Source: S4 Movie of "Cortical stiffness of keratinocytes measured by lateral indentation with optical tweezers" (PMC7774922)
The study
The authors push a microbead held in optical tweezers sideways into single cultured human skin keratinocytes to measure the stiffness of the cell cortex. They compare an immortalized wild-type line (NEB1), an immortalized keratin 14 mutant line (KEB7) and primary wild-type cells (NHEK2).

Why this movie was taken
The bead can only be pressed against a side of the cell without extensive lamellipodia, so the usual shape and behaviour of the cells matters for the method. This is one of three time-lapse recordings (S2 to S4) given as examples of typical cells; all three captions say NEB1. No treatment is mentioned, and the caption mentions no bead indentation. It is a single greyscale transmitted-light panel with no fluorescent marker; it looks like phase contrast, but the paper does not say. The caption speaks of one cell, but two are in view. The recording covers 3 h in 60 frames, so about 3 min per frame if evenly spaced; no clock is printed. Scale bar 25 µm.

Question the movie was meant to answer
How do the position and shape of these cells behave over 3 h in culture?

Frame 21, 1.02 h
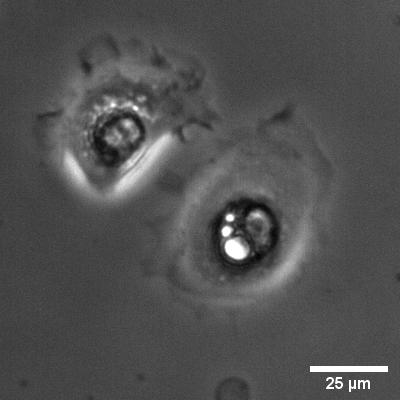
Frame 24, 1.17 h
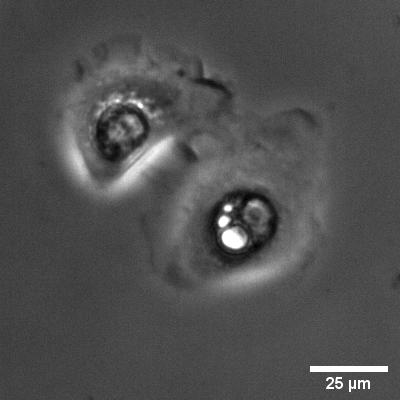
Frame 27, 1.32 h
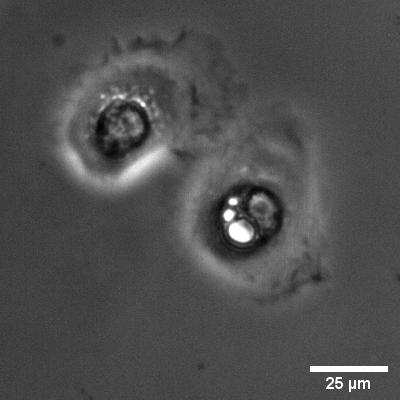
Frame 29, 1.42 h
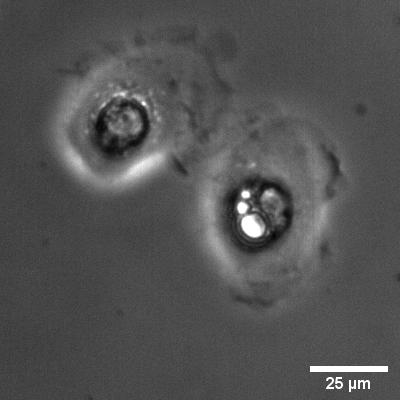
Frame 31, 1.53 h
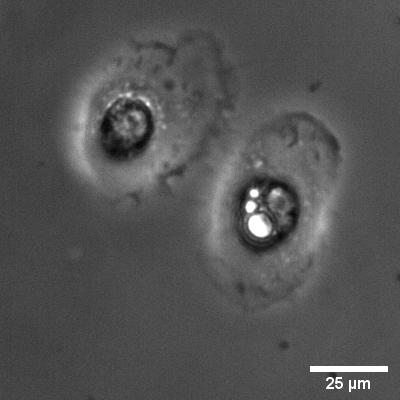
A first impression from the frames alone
Inner front-rear order stays on the old axis after the protruding edge turns. Seen: while the cell is polarised, bright granules sit between nucleus and front and darker material lies behind the nucleus. From about 1.5 h lamella spreads over the former tail and neighbour-facing flank, and by 1.93 h the old front has withdrawn. The granule cap still sits on the old-front side of the nucleus, with the thick dark crescent on the old-tail side, until at least about 2.2 h. In many cells the Golgi, lysosomes and centrosome sit on a preferred side relative to migration (established). Inference: the margin repolarised while the organelle layout kept a memory of the earlier axis, which may explain why the new polarity brought only a few micrometres of travel and then dissolved into all-round spreading.

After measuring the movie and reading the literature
Inner granules stay put when cell edge re-forms
In one crawling human skin cell, bright grains beside the nucleus swung round during a first slow turn but then stayed on the same side while the cell's edge withdrew there and became active elsewhere, much like the slow inner re-aiming already known from other cells.

The checks that count against the finding come first. It rests on one cell. The granules are unlabelled. The early part of the claimed mismatch disappeared when I removed the side facing the neighbouring cell.

The first reader proposed that when this crawling skin cell's edge turned, the bright grains beside its nucleus stayed on the old axis, and that this memory made the new direction fail.

The grains did not keep their original axis. Over the first 1.5 h their average direction swung from about 145 (poorly measured) to 70 degrees, the same way as the ruffling front. Some of that swing may be grains lost on one side and gained on the other, since tracked pattern rotation from frame 20 is much smaller.

In frames 31-37 ruffling seemed to run up to 54 degrees ahead of the grains. That gap came from activity towards the neighbour. On the free margin, ruffling stayed stronger on the grain side through frame 42. So there is no reliable mismatch in that interval.

A mismatch does appear later. In frames 38-42 the brightest free rim, the sign of a withdrawn upright edge, lies at the top beside the grains, having been at left and bottom before. In 17 of 17 frames from 43 to 59, free-margin ruffling is stronger opposite the grains, whose direction remains 38-85 degrees. The grain pattern shifts by about 1 degree between frames 30 and 46. Against this, the average rim angle does not change relative to the grains, late ruffling is nearly all-round, and spot counts are mostly not significantly one-sided after frame 33.

The grains are unlikely to be an optical effect of the nucleus: they persist as separate spots, and the nuclear texture turned about 24 degrees while they did not. That also rules out a rigid block. The dark crescent is less informative and may simply be an off-centre nucleus.

Cause is untested. Slow inner re-aiming and plain loss of polarity after contact fit almost equally. The claim that old layout shortened travel is not supported, because the nucleus moved 9.2 µm away from the grains in that time.

The source paper does not discuss any of this. Its nearest relative is work in RPE1 cells, where the Golgi axis follows protrusion with delays of up to about three hours. Two further movies could not test it. What remains is one compatible, unlabelled example of a known lag.

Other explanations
(1) No second axis, about 40%: after contact the cell loses polarity, spreads all round, and nothing redirects the granules. For: the ruffle vector is nearly isotropic in f43-46, the outline is round, and the mean rim angle does not change relative to the cap. Against: 17 of 17 late frames favour the side opposite the cap. One cell cannot separate this from the best explanation.
(2) Optical feature of an off-centre nuclear mound, about 10% for the cap, likely for much of the dark crescent. For: the crescent is a steady thick rim from f32. Against for the cap: discrete spots outside the rim that persist as tracks, and the nuclear texture turned about -24 deg in f30-46 while the granule pattern turned -1 deg. Against microscope-wide shading: the S2 crescent lies at upper right, and the neighbour's ring asymmetry is mostly 0.04-0.14, maximum 0.22, with changing direction.
(3) Random granule placement, about 5%: rejected for f26-33; spot counts alone do not exclude it for most of f34-46, though direction is steady.
(4) Nucleus and granules turning as one rigid block: rejected.
(5) Drift or splice in f31-46: rejected. Frame 60 is abrupt and unused.

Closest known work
Nearest, PMC8963884 (opened): RPE1 cells. The nucleus-Golgi axis follows protrusion-driven motion with a delay; post-Golgi trafficking lags protrusion by 19 +/- 11 min; the axis takes about 3 h to reorient to an imposed Cdc42 front in free cells (half of cells within 1 h on round patterns); likened to a compass needle with inertia. Same: edge changes first, inner layout later or not at all. Differs: labelled, many cells, other cell type. Left as new: only that unlabelled granules in one keratinocyte touching a neighbour behave compatibly.
PMC9179490 (opened): Dictyostelium; centrosome reorients within seconds after a new pseudopod and normally sits behind the nucleus. Same: pseudopod first. Differs: far faster.
PMC6373915 (opened): fibroblasts on wrinkling substrates; Golgi position and nuclear orientation respond differently. Same: inner axes can decouple. Differs: topographic cue, populations.
PMC12058119, PMC5201024, PMC10629497 (abstracts only): molecules affecting Golgi reorientation, not spontaneous turns.
No keratinocyte report was found in 8 searches, which is not proof of absence.

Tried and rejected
Ruffle-versus-cap gap in f31-37: withdrawn as evidence after excluding the neighbour sector. Halo-opposite front vector: points at the contact from f38, discarded. Rigid nucleus-granule block: rejected. Outline segmentation: leaked into the halo and missed thin lamella, discarded. Threshold nuclear-mound mask: failed in most frames before f39, replaced by a polar ring fit from f18 (17). Early granule angles in checks lost granules to halo exclusion and differ from a check by up to 70 deg in f8-17; f1-4 are unreliable in all versions. Direct f24-f46 pattern match gave -50 deg at correlation 0.52, but cumulative tracking from f20 gave about -12 to -17 deg by f44-46; so granule rotation before f30 is uncertain, partly gain and loss of granules rather than turning. S2 and S3 as repeats: granules hidden by halo (32, 33).

